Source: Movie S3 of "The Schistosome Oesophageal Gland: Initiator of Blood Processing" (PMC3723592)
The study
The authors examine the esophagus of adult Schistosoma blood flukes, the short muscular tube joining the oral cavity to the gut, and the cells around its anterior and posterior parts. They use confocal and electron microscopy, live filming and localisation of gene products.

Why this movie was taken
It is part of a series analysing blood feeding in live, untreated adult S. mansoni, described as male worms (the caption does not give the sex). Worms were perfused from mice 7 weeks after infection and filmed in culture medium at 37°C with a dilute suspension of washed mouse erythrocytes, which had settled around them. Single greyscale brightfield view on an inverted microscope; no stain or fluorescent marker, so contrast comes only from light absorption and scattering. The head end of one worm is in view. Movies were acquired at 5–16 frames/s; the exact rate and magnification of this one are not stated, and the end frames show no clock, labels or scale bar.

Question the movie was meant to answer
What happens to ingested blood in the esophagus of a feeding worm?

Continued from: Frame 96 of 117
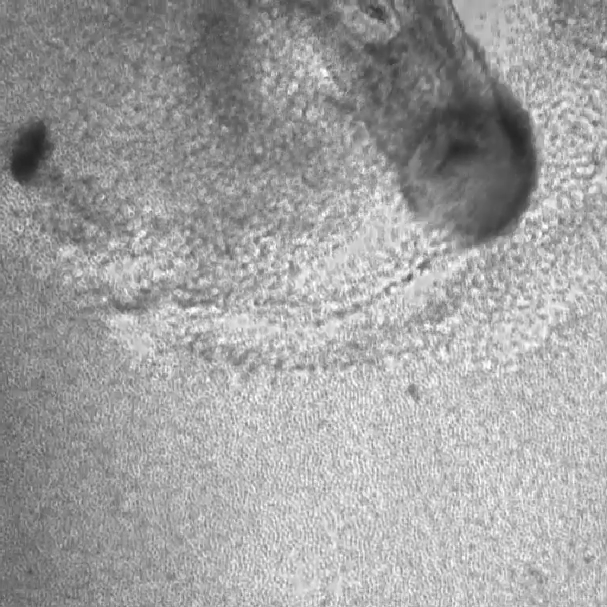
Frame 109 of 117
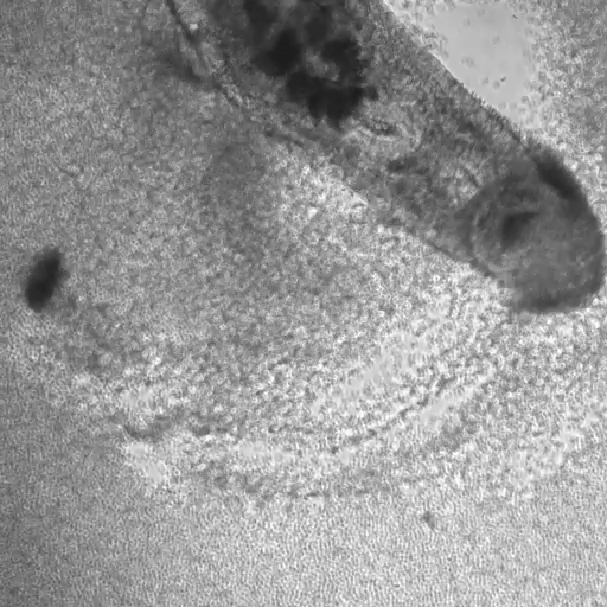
The worm finishes its return swing, then reverses. Relative to the bed, the oral sucker first keeps moving fast, slows and draws back toward the body, then heads back toward its scraped track by nearly half its width over the last four intervals. Gut-to-sucker distance hardly changes during the reversal and the gut front follows less far, so longitudinal muscle probably bends the neck base rather than shortening the neck.

The field has followed the animal, bringing back the gut front. Its dark contents form lobes with pale gaps, fitting clumped heme pigment. The posterior compartment's core is now a thin, speckled slit only about two red-cell diameters from the nearest gut lobe, half the distance before the gut front left view. The shorter neck accounts for part of this, but the core may also have moved on while hidden. Its thinning could mean that some contents have passed or that the lumen has partly closed.

Just behind the sucker's base, a pale, striated patch with a dark centre has become visible, in the position of the anterior esophageal bulge at the start. The worm may be collecting blood there again, although turning of the neck could also expose it. A dark spot between the two keeps its distance from the posterior core, so it is probably tissue, not traveling blood. The angular oral fold thickens within the sucker's concentric muscle.

The shadow beside the neck base has stayed with the bed, favoring banked cells over body.

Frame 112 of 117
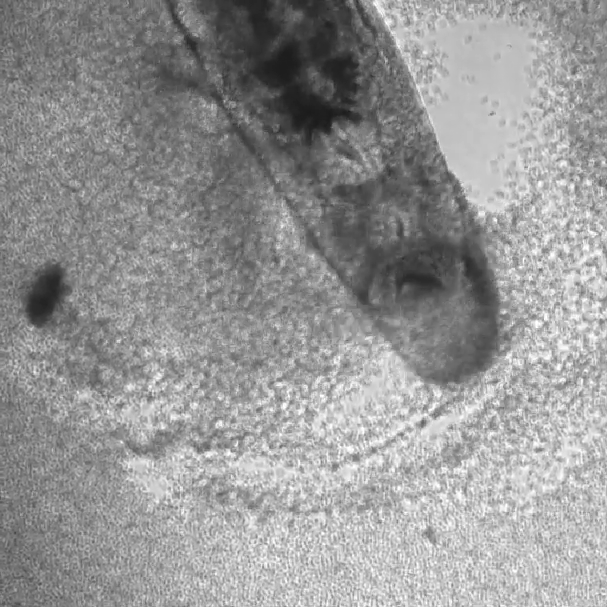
The worm continues its reversal at a steady pace, the oral sucker crossing about a quarter to a third of its width per interval relative to the bed. Unlike the preceding bend, the neck now also shortens: gut front to oral fold falls by roughly an eighth as the neck broadens. Longitudinal muscle contracting around nearly incompressible tissue would explain both, although some rolling may contribute.

The departing neck enlarges the cell-free area along its trailing side, so the body displaces erythrocytes too.

The angular oral fold flattens into a transverse arch within the concentric sucker muscle, again favouring a deforming lining. Just behind it, a short dark line along the neck axis becomes clearer inside the pale patch. By its position this is the anterior esophageal compartment, with either a thin thread of blood or a nearly closed lumen at its centre. The posterior compartment looks broader and more streaked, and its dark core breaks into fainter lines beside the gut without advancing. Spreading contents among lining plates would look like this, and so would an emptied, folded lumen. No bolus is seen crossing the neck in this interval.

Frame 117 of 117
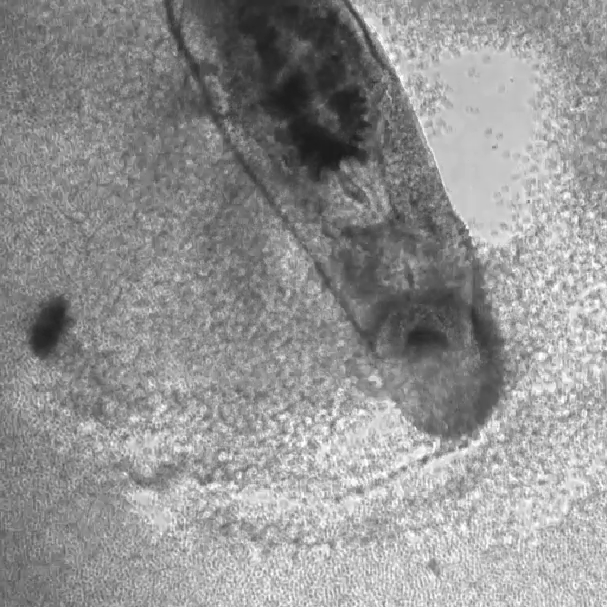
The worm ends its reversal: the oral sucker slows, stops after about a tenth of its width, then returns to its starting side as the neck extends. Gut front to oral fold lengthens by about 7%, and the tip reaches the scraped track, so longitudinal muscle is probably relaxing as circular muscle squeezes.

At the turning point the sucker rounds out, its leading wall becoming a distinct curved margin that fades on the return. Flaring of the cup or rolling fits. Meanwhile pale slits flank the dark line behind the oral fold, then largely close. The anterior esophageal compartment has probably opened briefly around a thin core, as it looked at the start, though tissue compression remains possible.

The posterior core sharpens again into a slit in the same place, close to the gut but still separate from it. It may be the last of the material that entered this compartment earlier or a partly closed lumen. Grains across the cup could be red cells inside or beneath it. Taken together, the visible frames support passage of dark material into the posterior esophagus, but neither its entry into the gut nor the breaking of red cells is seen.

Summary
Schistosomes swallow blood through the oral sucker into a muscular, gland-lined esophagus with anterior and posterior compartments, and on into a blind gut. This worm's dark gut contents probably contain heme pigment from earlier meals. The 117 frames span about 7–23 s if no acquired frames were dropped, and the first 15 are also the last of a companion film of the same worm filling its anterior esophageal bulge.

The worm held that bulge, a dark core between pale margins behind the sucker, through frame 15. It then swept its head through settled erythrocytes and stripped cells from the bed (16–24), reached out (by 36), and swept back (39–48) and out of view (by 63). Unequal longitudinal contraction probably bent the neck, with circular muscle extending it.

A dark streak appeared at the entrance to the posterior compartment (41–43), thickened (44–48) and extended back into it (49–54, about 0.3–1 s). It remained as a core there (76–93) and lay closer to the gut as a thin slit by 104–117, when a bulge-like patch was again visible behind the sucker. A return swing (84–96) and shorter reversals (109–117) accompanied this.

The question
The movie most likely shows ingested blood gathered in the anterior esophagus and later passed into the posterior compartment, where it was held beside the gut. The streak's rear tip went from about eight to six red-cell diameters from the gut front (48–54) while the neck lengthened, then to about five (76–83), four (93) and two (109); neck shortening explains part of the last approaches. This agrees with other accounts, in which erythrocytes collect in the anterior compartment and pass as a bolus to the posterior one (PMC4269844), driven by peristalsis (PMC4133383).

Three things are not shown. The move from anterior bulge to posterior inlet falls in frames where the neck is blurred or out of view. No core is seen joining the gut contents. The core is only about one red cell wide and shows no cell outlines, so it cannot tell intact cells from lysed ones; other work places lysis in *S. mansoni* in the posterior compartment (PMC4269844). A lining fold turned into view, or the leucocyte plug described in the companion film, remains an alternative.

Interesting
First, material paused at the posterior inlet for several frames before entering (44–49). A constriction between compartments could meter blood past the posterior gland secretions. My confidence is moderate, because bending and rolling also change the view. Faster filming of gently restrained worms with fluorescent erythrocytes would test it.

Second, the sucker stripped erythrocytes from the bed (16–24) and later left a cell-free track and ridge (63). I am confident of the displacement. The companion film's caption reads such sweeping as gathering cells for ingestion, but locomotion could do the same. Counting labelled cells taken up per sweep would separate them.

Third, a dense clump with a faint trail lay outside the sucker (80–117) and stayed with the bed. It could be regurgitated waste, packed erythrocytes or debris. My confidence in regurgitation is low, because its place was outside the field earlier and its release was not seen. A wider field, plus hemozoin birefringence on the recovered clump, would test it.

